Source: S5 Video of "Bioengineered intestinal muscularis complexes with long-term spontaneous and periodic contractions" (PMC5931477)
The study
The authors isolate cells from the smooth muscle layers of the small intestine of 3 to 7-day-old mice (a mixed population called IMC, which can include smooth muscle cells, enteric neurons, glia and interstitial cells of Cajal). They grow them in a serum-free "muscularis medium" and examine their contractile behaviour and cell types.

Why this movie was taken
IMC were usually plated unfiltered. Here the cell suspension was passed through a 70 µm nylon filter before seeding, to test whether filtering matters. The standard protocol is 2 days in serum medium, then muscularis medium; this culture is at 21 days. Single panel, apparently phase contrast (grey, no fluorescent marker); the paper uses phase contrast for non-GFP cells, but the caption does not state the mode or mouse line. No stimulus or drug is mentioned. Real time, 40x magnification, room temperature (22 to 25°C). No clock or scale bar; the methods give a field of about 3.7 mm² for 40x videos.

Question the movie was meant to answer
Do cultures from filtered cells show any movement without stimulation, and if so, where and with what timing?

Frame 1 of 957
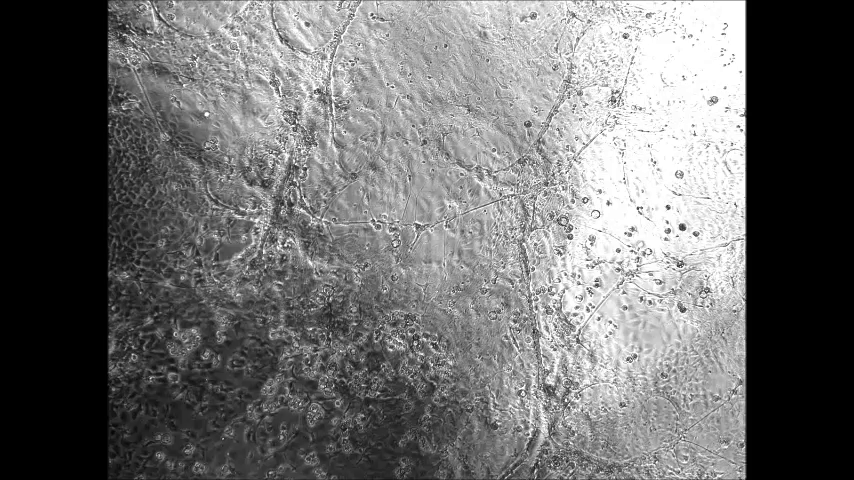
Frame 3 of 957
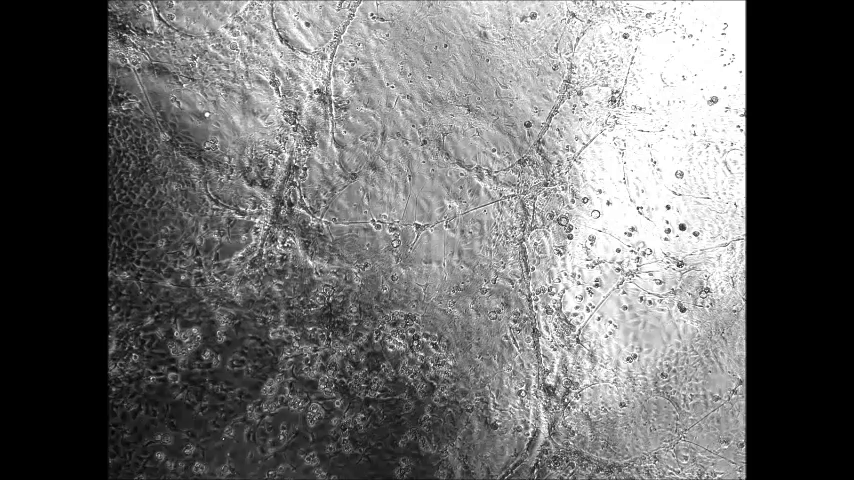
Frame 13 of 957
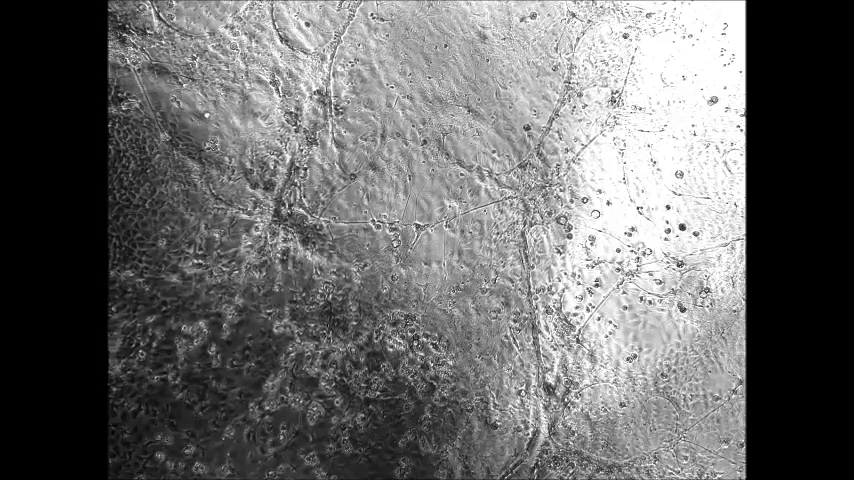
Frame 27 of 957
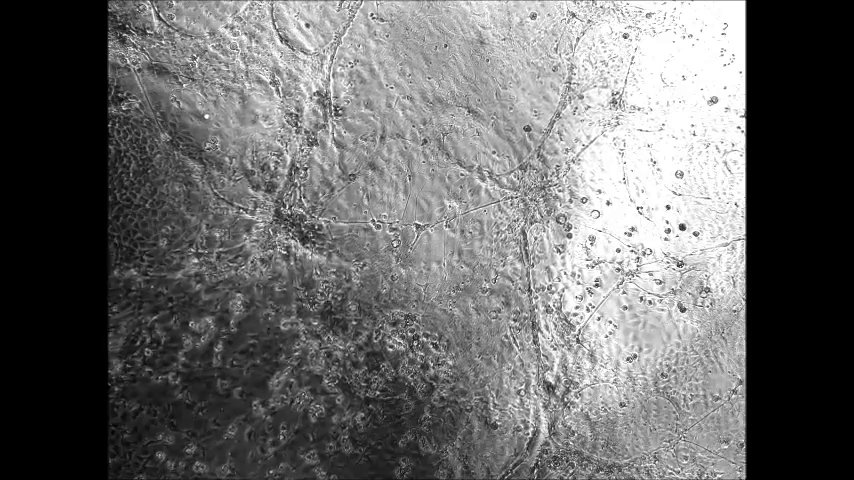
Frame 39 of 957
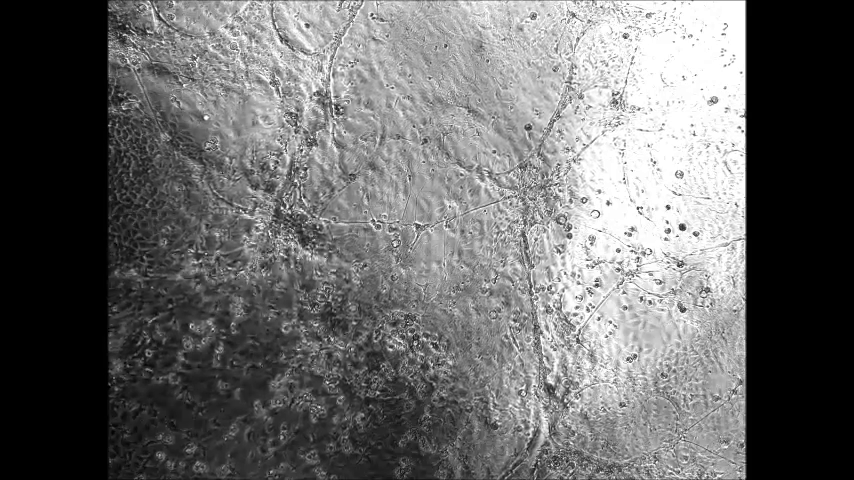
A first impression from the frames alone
The left focus behaves like one complete bout: slow start with rests, acceleration, slowing, then an abrupt stop. Seen: the kymograph shows 16 full beats. Intervals from the noted peaks run 76, 60, 52, 44, 48, 54, 58, 54, 44, 54, 50, 58, 56, 64, 60, and then no full beat. Flat rests follow the first beats, vanish during the fast phase, and the last beats are still well formed before activity stops. Most of the early rate change comes from loss of the rest period. Known: intestinal pacemaking can wax and wane or occur in clusters. Inference: the patch may switch on and off in bouts, so the clip may capture a whole episode and not steady slow-wave pacing. A mean rate would then describe the bout and not the pacemaker. A stop without a clear preceding fade suggests failure to trigger more than muscle fatigue.

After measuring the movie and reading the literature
Beating gut-muscle patch pauses while its neighbours continue
One patch of cultured mouse gut muscle beats sixteen times and then stays relaxed for the last 2.7 seconds while its neighbours keep moving; in one other film a patch stops and restarts twice beside a steady one, but why either of them stops is not shown.

What cannot be tested comes first: the clip has no calcium signal, no restart and no drug, so the cause of the stop is not shown.

The muscle at the left-hand node does what the first reader saw. It contracts sixteen times and then stays relaxed for the last 82 frames, about 2.7 s, when its longest earlier rest was 36. The clip is not frozen: the right node and the band below it contract again in that stretch. Each contraction lasts about the same, so nearly all of the rate change is change in the rest between beats (r=0.94).

The larger claim, one complete bout with its own rate curve, is not shown. The patch already moves in the first frame, and only about one beat is surely missing at the end. The right node, not in step with the left (vector strength 0.05), also quickens and slows without stopping, so a shared cause such as cooling could set the trend. Nor is the stop unannounced: rests lengthen, and the last six beats are smaller in two of three tracked patches.

Stopping and restarting does occur in one of five other movies. In the SNP movie, before drug, one cluster rests from 7 to 14.7 s, beats until 40.6 s, rests ten seconds and resumes at full size, while the cluster beside it beats 22 times without a miss. Fourteen of its 17 beats follow that neighbour by 0.7-1.2 s. Its two pauses are 2.96 and 3.88 of its own interval, and six of six long intervals at another site are about double. This suggests skipped beats, which I put at 45%. Against it, 3.88 is not a clean multiple; after the second pause the cluster runs slower than the neighbour; the doubling site is not locked to that neighbour; and a weaker site pauses for about 5.1 and 3.7 intervals, overlapping in time, as if a wider region paused together.

The paper does not discuss pauses in the passages read. It reduces each region to one Fourier period, and the plotted SNP trace comes from the steady, arrowed cluster. Other traces show missing or small beats that recover. In intact mouse intestine, clustered contractions with quiet gaps and dropped waves at weakly coupled points are established. What is left is one culture example of known behaviour. Ten minutes of calcium imaging of two neighbouring clusters across a pause, with and without TTX, would decide: rhythmic calcium in pacing cells during silence means block; none means the pacemaker paused.

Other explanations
1. On/off bouts of the patch's own pacemaker, as the reader proposes (about 25%). For: S9 shows on-off-on, with gaps of 7.7 and 10 s, and two sites quiet together. Against: S5 shows neither the start nor a restart; the slow-fast-slow profile is absent from the S9 bout (0 of 1) and is present in the S5 right node, which does not stop (onset intervals 56, 50, 48, 60, lengthening to 78).

2. Handling or cooling transient, with run-down or fatigue (about 25% for the stop, more likely for the rate trend). For: both nodes start together (onset frame 11), speed up and then slow; contraction shrinks late in 2 of 3 left patches and in the right node. Against: it does not itself explain why only the left node stops; S9 pauses recover. Time since leaving the incubator is not given.

3. Inhibition by the right-band contraction. The first long rest and the final silence overlap events near 38 and 875 (2 of 6); the other four overlap rests of 14-30 frames, within the ordinary range. Not supported, but six events are few.

4. Neural (nitrergic) gating as in intact gut. Untested: no TTX in S5 or the S9 'before' segment. Under 10 µM TTX in S14 the pattern was not scored for bouts.

5. Imaging artefact (frozen frames, focus, splice). Rejected: other regions move throughout.

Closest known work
Nearest: PMC7817771 (Parsons & Huizinga 2021, opened): intact mouse small intestine; contractions at slow-wave frequency grouped in clusters (mode about 30 s) separated by gaps (mean 18.9 s, range 4.8-55.6 s), abolished by TTX, lidocaine or NO synthase block; inhibitory patches under 10 s that persist in TTX; sudden termination of contractions. Same: regular beats, then quiet. Differs: perfused whole gut, distention-driven. Left as new: only that a stop and restart of one cluster beside a steady one is visible in dissociated culture (one S9 field, two pauses).
PMC4740389 (Parsons & Huizinga 2016, opened): weakly coupled ICC model and gut maps; low coupling gives frequency steps and wave drops. Same: dropped-beat mechanism. Differs: intact gut and model; I saw up to three beats missed in a row.
PMC5931477 (source, opened): same cultures; plots similar isolated gaps without comment.
PMC6131399 (opened): engineered smooth muscle, unceasing rhythmic contraction for 10 weeks; no pauses in passages read.
PMC4259486 (opened): cultured rat muscle strips, periodic contraction; no pauses in passages read.
PMC4565569 (abstract opening only): NO-related arrhythmic contractions in mouse colon.
PMC3088688 (abstract opening only): guinea-pig jejunum segmentation episodes, 40-60 s on and 40-200 s off, ENS-dependent.

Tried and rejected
Template tracking at the left node itself jumped between features; replaced by principal-component traces and neighbouring patches. Right-band contractions as the cause of left pauses: 2 of 6 events match, rejected. Left-right phase locking in S5: none (0.05). Automatic pause scan of other movies: 'long intervals' in S2 sample 2, S3 d35/d42 and S14 come with coarse time sampling or weak signal and are not counted as repeats; S3 d7 gave no scorable trace. 'Stop without fade' in S5: withdrawn, amplitude falls in 2 of 3 patches. Frozen end of clip: rejected. A finer S9 time series and further figures were not obtained because the call budget was spent.

